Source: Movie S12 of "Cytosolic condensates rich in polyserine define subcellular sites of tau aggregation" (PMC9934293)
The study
The authors work with HEK293 tau biosensor cells, a human cell line stably expressing fluorescently tagged tau repeat domain (K18) with the P301S mutation. They add tau seeds (clarified brain homogenate from tau transgenic mice) by lipofection and study how serine-repeat protein sequences relate to tau in cells.

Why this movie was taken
It is a live-imaging test of an artificial protein made of 42 consecutive serines fused to a Halo tag, introduced by transfection, in cells given tau seeds. Tau-YFP is green, 42-serine-Halo is magenta in the frames (the movie legend calls it red), and Hoechst-stained DNA is blue; overlap of green and magenta looks pale or white. Transfected cells can differ in Halo level. Single merged panel. Frames are 15 min apart; the printed clock, read as hours:minutes since imaging began, runs from 00:00 to 12:30 (the paper states 24 h of imaging, so this is probably an excerpt). Scale bar 10 µm.

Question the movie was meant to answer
How do the tau-YFP and 42-serine-Halo signals change over time in seeded cells, and how do they relate to each other in place and timing?

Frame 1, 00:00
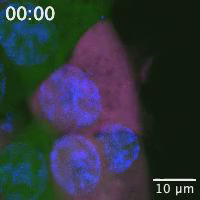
These human HEK293 cells make a fluorescent reporter from tau's repeat domain, the part that stacks into amyloid fibres. P301S makes it more prone to aggregate, yet in biosensor lines it normally stays soluble until an outside seed enters the cytosol and templates its conversion, which gathers diffuse tau into bright inclusions. Here lipofection delivers seeds from tau transgenic mouse brain. Some cells also express 42 serines fused to Halo, an artificial stretch with no obvious enzymatic job, so the test is whether polyserine alone assembles, and whether it does so before, with or after tau, and in the same place.

Both proteins still look soluble. Tau-YFP fills the neighbouring cells smoothly, with no inclusions, so any seeds inside them have not yet produced visible aggregates. Polyserine-Halo is spread through the cytoplasm of the tapering cell at the cluster's edge, and more weakly through the cells below it; it also seems to enter the nuclei, although signal above or below them could contribute. Tau-YFP looks weaker in these Halo-positive cells, perhaps from lower expression or because Halo dominates the merge. The nuclei are intact and in interphase. Small seeded assemblies could already exist below the resolution of this image.

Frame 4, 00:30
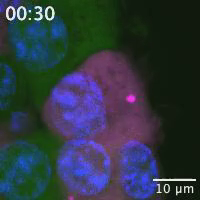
Polyserine has begun to assemble before tau shows any visible change. In the edge cell, 42-serine-Halo now forms one compact, rounded cytoplasmic focus about 2 µm across. It was absent 15 minutes earlier, and a smaller focus lies beside the nucleus of a cell below. Plenty of Halo stays diffuse around the focus, as expected if the protein has passed a solubility threshold and a dense assembly now coexists with a soluble pool. Such quick appearance would suit nucleation followed by rapid recruitment, or fusion of smaller clusters, but a focus formed earlier could also have drifted into the imaged plane. Its round shape does not show whether it is liquid or solid.

Tau-YFP remains smooth in the neighbours and shows no clear enrichment in the focus, so visible tau inclusions are not needed for polyserine to gather; a small tau seed inside it cannot be excluded. The edge cell also pulls in its tapered tip and becomes blunter, probably ordinary motility.

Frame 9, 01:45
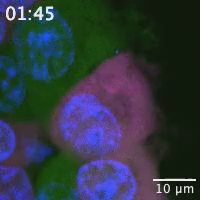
The polyserine assembly in the edge cell most likely persists while moving through the cytoplasm, rather than dissolving and re-forming. Its focus is bright at 00:45, faint at 01:00 and 01:15, compact and bright again at 01:30, then only a faint blur at 01:45. Movement in and out of the imaged plane explains this best, because the diffuse Halo pool shows no matching rise and fall; rapid disassembly is less likely but not excluded. This weakens the earlier reading: the focus's sudden appearance at 00:30 is not reliable evidence that it assembled then.

The focus also ends up closer to the nucleus, from roughly 6 µm to about 3 µm from its edge, partly because the nucleus itself shifts. Microtubule transport or cytoplasmic flow could contribute. Tau-YFP remains smooth and is not visibly enriched at the focus, so polyserine still assembles without a detectable tau inclusion.

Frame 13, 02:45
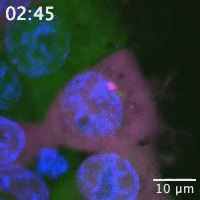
Tau-YFP begins to gather in the polyserine assembly while the edge cell holds that assembly against the nuclear envelope. The 42-serine-Halo focus is visible in every frame from 02:00, which supports a persistent body that had been moving in and out of plane. Tau at the focus rises from about 1.3 times the surrounding cytoplasm at 02:00 to about 1.7 times at 02:30 and 02:45. Brightness of the Halo itself cannot explain this, because equally bright foci at 00:30 and 00:45 held no extra tau. Polyserine assemblies bind tau monomers and seeds in vitro and gather seeds in cells (PMC12926022), so either a trapped seed starting to grow or simple binding of tau would fit. A second, faint tau hint lies about 2 µm away along the nucleus at 02:45, too weak to call.

The focus stays at the nuclear margin while the nucleus shifts about 4 µm toward the cell's tip. This could reflect a tether to the nucleus or to nearby centrosomal microtubules, or simple crowding. Another tiny Halo spot appears in the cytoplasm at 02:45, while plenty of Halo stays diffuse.

Below, a small, lobed body of dense chromatin stays compact without separating from 02:00 to 02:45, more like a dying nucleus than normal division.

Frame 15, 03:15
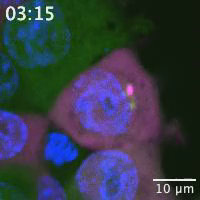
Tau is converting in the edge cell, both at the polyserine assembly and right beside it. Tau-YFP at the 42-serine-Halo focus is now more than twice the surrounding level, up from less than twofold at 02:45. The faint tau hint along the nuclear margin also reappears at 03:00 and is a distinct small inclusion by 03:15, centred about 4 µm from the focus, with a thin tau signal between them. The side inclusion has little Halo, so tau is both within or on the polyserine body and growing outside it. Polyserine was visible first, by about two hours. The simplest reading is that seeds held at the assembly began to template tau there, with growth or a fragment extending outward; a separate seed arriving at a shared perinuclear site remains possible, and one cell cannot separate these.

The Halo focus stays bright and lengthens slightly, while soluble Halo remains plentiful. Diffuse tau-YFP in the cytoplasm has not fallen, so little has been consumed yet.

The dense chromatin below keeps its clumped, grooved texture without shrinking or fragmenting, so delayed mitosis is more plausible than my earlier note allowed.

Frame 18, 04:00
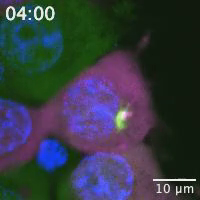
Tau conversion is now running fast in the edge cell, and it is building directly onto the polyserine assembly. At 03:30 tau-YFP forms two bodies, one coinciding with the 42-serine-Halo focus and one about 2.5 µm farther along the nucleus. By 03:45 they are joined beads, and by 04:00 a bright crescent about 5 µm long against the nucleus. This fits templated growth, with fibre ends capturing soluble tau-YFP, and merging of the two bodies also contributes.

The polyserine focus turns pale from 03:30 as tau in it keeps rising, so the two overlap, though stacking in depth could add to this. Most of the tau body beyond it lacks strong Halo, and a Halo-rich tip projects away from the nucleus. Since tau gathered at the focus before the larger body formed, outgrowth from the polyserine assembly is the likelier route, with coalescence joining in. The pair slides about 5 µm along the nuclear margin together, suggesting attachment.

Halo-poor neighbours keep smooth tau-YFP. The dense chromatin nearby still has not separated.

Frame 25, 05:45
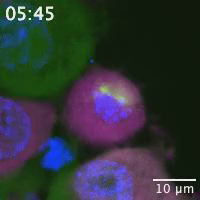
The edge cell converts its soluble tau into a large mixed tau-polyserine inclusion, then abruptly rounds up, probably to enter mitosis. From 04:00 to 05:15 the tau-YFP body grows from about 5 to 8.5 µm long, roughly tripling its area in this plane, and flattens the nuclear margin beside it, while fine tau threads extend over or into the nucleus. Over 04:00 to 05:45 diffuse tau-YFP in the cytoplasm falls by about 40%, although soluble tau in the neighbours holds steady and diffuse Halo does not fall. That is what templated growth predicts: the inclusion feeds on the cell's own soluble reporter. Its core turns white with a tau-rich rim; Halo there is about 1.7 times the cytoplasmic level, so polyserine probably spreads with the growing core rather than being left at one tip.

Between 05:30 and 05:45 the cell retracts and its chromatin becomes a compact, ragged mass, fitting mitosis better than apoptosis, though dying is not excluded. The inclusion now looks like a dim line and haze along the chromatin. Rounding has probably lifted it out of focus; real disassembly is possible, but surprising for amyloid within 15 minutes.

Halo-poor neighbours still show smooth tau-YFP.

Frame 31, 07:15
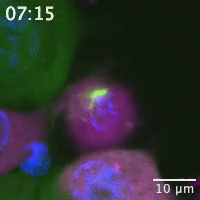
The edge cell seems stuck in an early mitosis-like state while its tau inclusion persists, sprouts threads and keeps draining soluble tau. It stays round for 90 minutes, and its chromatin loosens from one mass into scattered clumps and loops, with no clear metaphase plate or separation. Delayed prometaphase fits, and a rigid inclusion against the chromosomes could hinder spindle attachment, but seeding stress, transfection stress or early death could do the same.

The tau-YFP body is bright and compact again by 06:00, so its dimming at 05:45 was probably loss of focus, not disassembly. Diffuse tau-YFP halves again, to about a third of its 04:00 level, while the cell below holds steady, so conversion continues through rounding. From 06:45, threads spread from the body into the cytoplasm and along the chromatin, as expected if fibre growth continues, though rotation could expose existing ones. The body now looks tau-rich, with Halo near the cytoplasmic level and no distinct core; polyserine may lie out of plane or have dispersed.

In the Halo-positive cell below, a small polyserine focus appears at the nuclear margin at 07:15, without visible tau. The nearby dense chromatin still has not separated, making death or prolonged arrest likelier than normal division.

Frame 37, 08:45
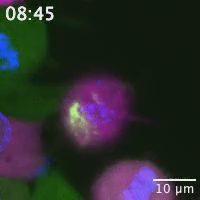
The edge cell remains held in a mitosis-like state, now about three hours after rounding, while its tau inclusion loosens into a fibrous mesh. The dense tau-YFP body, now along one side of the chromatin, fans into pale threads reaching the cell cortex, and by 08:30 a small tau strand lies across the chromosomes. Fibre growth probably contributes, though cell rotation could expose existing threads. Halo is diffuse, with no distinct polyserine core.

The Halo-positive cell below offers a useful contrast: its chromatin gathers into a plate-like band between 07:30 and 07:45. Its small polyserine focus comes and goes, probably through the focal plane, and gains no visible tau. So a polyserine focus alone need not prevent chromosome alignment, which makes the tau inclusion a stronger suspect in the edge cell, though the plate has not separated by 08:45.

The Halo-poor neighbour above also condenses its chromatin with tau still smooth. The small dense chromatin mass dwindles without dividing, favouring death, or drift out of plane.

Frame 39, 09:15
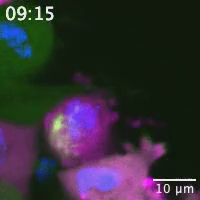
The edge cell probably leaves its prolonged mitosis-like state without visibly dividing. At 09:00 its chromatin lies in two loose groups about 7 µm apart, which could be a disordered attempt at segregation or just scattered chromosomes; by 09:15 it has gathered into one broad, smoother mass. The cell shifts toward its neighbour and sheds or extends Halo-filled blebs, common at mitotic exit. Mitotic slippage or a failed division fits, but a daughter outside the plane or early death could look similar. Tau-YFP stays assembled through this change: its dense part looks smaller, yet pale mesh and threads remain beside and over the chromatin, so reorganisation or tilt is likelier than dissolution.

The Halo-positive cell below probably completes chromosome segregation. Its plate gives way to a smooth, curved nucleus, and the cell flattens with blebs, though no sister nucleus is visible. The bright body alongside at 09:00 is richer in Halo and much poorer in tau-YFP than this cell, so it is more likely part of another transfected cell than a daughter. Polyserine foci remain near the nucleus without a visible tau inclusion.

The upper neighbour's chromatin forms a band while its tau stays smooth. The small DNA mass reappears at 09:15, so its earlier dwindling was partly focal drift.

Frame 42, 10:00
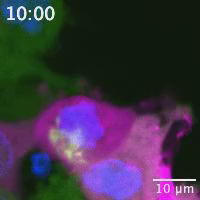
The edge cell now re-enters an interphase-like state, carrying its tau inclusion with it. It blebs strongly at 09:30, then smooths and spreads against its neighbour by 10:00, while its chromatin settles into one large, lobed nucleus with no visible sister. This recovery strengthens mitotic slippage and makes early death less likely, though a daughter outside the plane remains possible.

Tau-YFP persists as a fibrous mesh about 10 µm long, hugging the nuclear margin, with a pale patch over or within the nucleus. Amyloid fibres would be expected to survive mitotic exit, and chromatin reforming around them could produce the lobed shape. Polyserine-Halo stays mostly diffuse; the mesh's pale colour may include Halo, but no separate core has returned.

The upper neighbour also blebs at 09:30 and calms by 10:00, fitting mitotic exit, with tau still smooth. The Halo-positive cell below expands its oval nucleus; small polyserine foci remain beside it until 09:45, without a tau inclusion.

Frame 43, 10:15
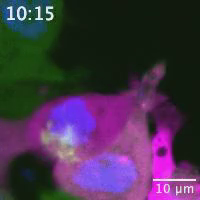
The edge cell keeps its tau inclusion bound to the re-formed nucleus. The tau-YFP mesh and the pale patch over or within the nucleus hold nearly the same arrangement while both shift about 2 µm together. This fits a stable fibrous network anchored to, or trapped in, the nuclear region, with no clear growth in these 15 minutes. Halo stays diffuse around it.

In the cell below, a compact polyserine focus is again visible at or over the nuclear margin, still without matching tau. It probably came back into the focal plane, since similar foci were there until 09:45. The cell's curled protrusion appears to have swung into a straight process about 10 µm long, as expected during spreading after division.

A very Halo-rich cell pushes further into view beside it. Its Halo looks continuous except for a dark, vacuole-like hole, so high expression does not obviously produce foci, although saturation could hide them. Neighbours' tau remains smooth.

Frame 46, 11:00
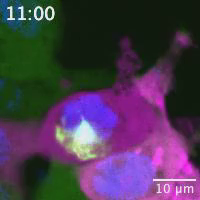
The edge cell's tau inclusion condenses into a bright wedge where it presses into the nucleus. The pale patch changes little by 10:30, then brightens and widens by 11:00 into a dense wedge about 5 µm across, seated in a notch between nuclear lobes, and the tau-YFP mesh around it brightens. Soluble tau is unlikely to have fed this alone: diffuse tau-YFP in this cell has been down to about a sixth of its early level since before 10:00, whereas its neighbours stay bright. Bundling of existing threads, and fibres tilting or moving into the imaged plane, are better explanations; the plane probably shifts by 11:00, since neighbouring tau also brightens slightly. Newly made tau joining at once could add some growth.

The wedge could indent the envelope or lie inside the nucleus; one plane cannot tell. In tau biosensor cells nuclear aggregates can form after cytoplasmic ones, some following mitosis (PMC12934672). Halo in the wedge's brightest part is about 1.4 times the cytoplasmic level, so polyserine has probably concentrated there again, though strong tau signal makes this uncertain.

In the cell below, an elongated Halo body about 4 µm long appears near the nucleus at 10:45 and persists at 11:00, alongside small perinuclear foci. It is probably a larger polyserine assembly, although overlapping Halo-rich neighbour cytoplasm is possible. It gains no visible tau, so polyserine assembly alone still does not trigger visible tau conversion here.

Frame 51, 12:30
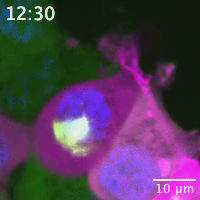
The edge cell consolidates its tau inclusion instead of clearing it. The pointed tau wedge at 11:00 broadens by 11:15 to 11:30 and fills in sideways, joining much of the mesh into a dense body about 9 µm across; after 11:45 it changes little. Bundling of existing fibres explains this better than fresh growth, because diffuse tau-YFP remains almost gone from the cytoplasm. The plateau then fits a network that has used up its supply and finished packing. The nucleus now curves around the inclusion's straight edge, as if a stiff mass were deforming it, though fibres inside the nucleus remain possible. The core is again white with a tau-rich rim, and its brightest part has about 1.5 times the cytoplasmic Halo level, so polyserine has probably rejoined it; saturated tau signal could still inflate that.

In the cell below, the elongated Halo body rounds to about 3 µm by 11:45 and persists. Liquid-like relaxation or rotation could explain this. It still lacks visible tau, and the Halo-poor neighbours keep smooth tau. Polyserine therefore precedes and meets tau in the edge cell, but does not suffice for visible conversion.

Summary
Seeded tau templates soluble tau-YFP into fibres, while 42-serine-Halo can form its own assemblies. At 00:00 both proteins are diffuse. The edge cell shows a compact polyserine focus at 00:30, which carries no extra tau, moves in and out of plane and is held at the nuclear margin from 02:00. Tau-YFP gathers in that focus by about 02:30, a small tau inclusion is distinct beside it at 03:15, and by 04:00 a tau crescent grows on the polyserine body. The two form a larger mixed inclusion by 05:15, while soluble tau in this cell starts to fall.

The cell rounds at 05:30–05:45 and stays in a mitosis-like state until about 09:15, while the inclusion persists and frays into threads. It re-enters an interphase-like state by 10:00 with no visible sister nucleus and almost no soluble tau. By 11:00 the mesh condenses into a dense body against the nucleus, which changes little from 11:45 to 12:30. The cell below forms polyserine assemblies but no visible tau inclusion, and Halo-poor neighbours keep smooth tau.

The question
The movie answers partly. In the one converting cell, polyserine-Halo assembles first (00:30), and tau-YFP gathers in that same assembly about two hours later (02:15–02:30), before the first separate tau spot beside it (02:45–03:15). The signals overlap at the focus from 03:30 and in a broad core by 05:15, which fits tau starting at polyserine and growing outward. The relationship then loosens: at 07:15 the inclusion is tau-rich and Halo is near its cytoplasmic level. From 11:00 to 12:30 Halo is again about 1.4 to 1.5 times the cytoplasmic level in the core, so renewed overlap is probable, though saturated tau signal limits this.

Polyserine does not suffice for visible conversion: foci in the lower cell carry no clear extra tau (07:15, 12:30). One converting cell, a merged image, unlabelled seeds and no Halo-only control leave causation open.

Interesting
1. The edge cell uses up its soluble tau. Diffuse tau-YFP is steady until about 04:00, falls by about 40% by 05:45, and is about a sixth of its early level from 09:45, while neighbours stay steady. Most of the loss comes as the inclusion grows, so the late condensation is probably bundling rather than new growth. Fairly sure of the loss, less of the bundling. Test: total YFP per cell from z-stacks, and photobleaching of the late inclusion to see whether it still takes up tau.

2. Tau inclusions may disturb mitosis. The edge cell spends over three hours rounded without a clear plate or visible division, while the cell below aligns its chromosomes. Low confidence, from one cell. Test: time mitosis in many cells with and without inclusions, with spindle markers and z-stacks.

3. The inclusion may deform the nucleus or become trapped inside it when the envelope re-forms. The nucleus curves around its straight edge at 12:30. Fairly sure of the close contact, unsure of the location. Test: lamin labelling with three-dimensional imaging or correlative electron microscopy.

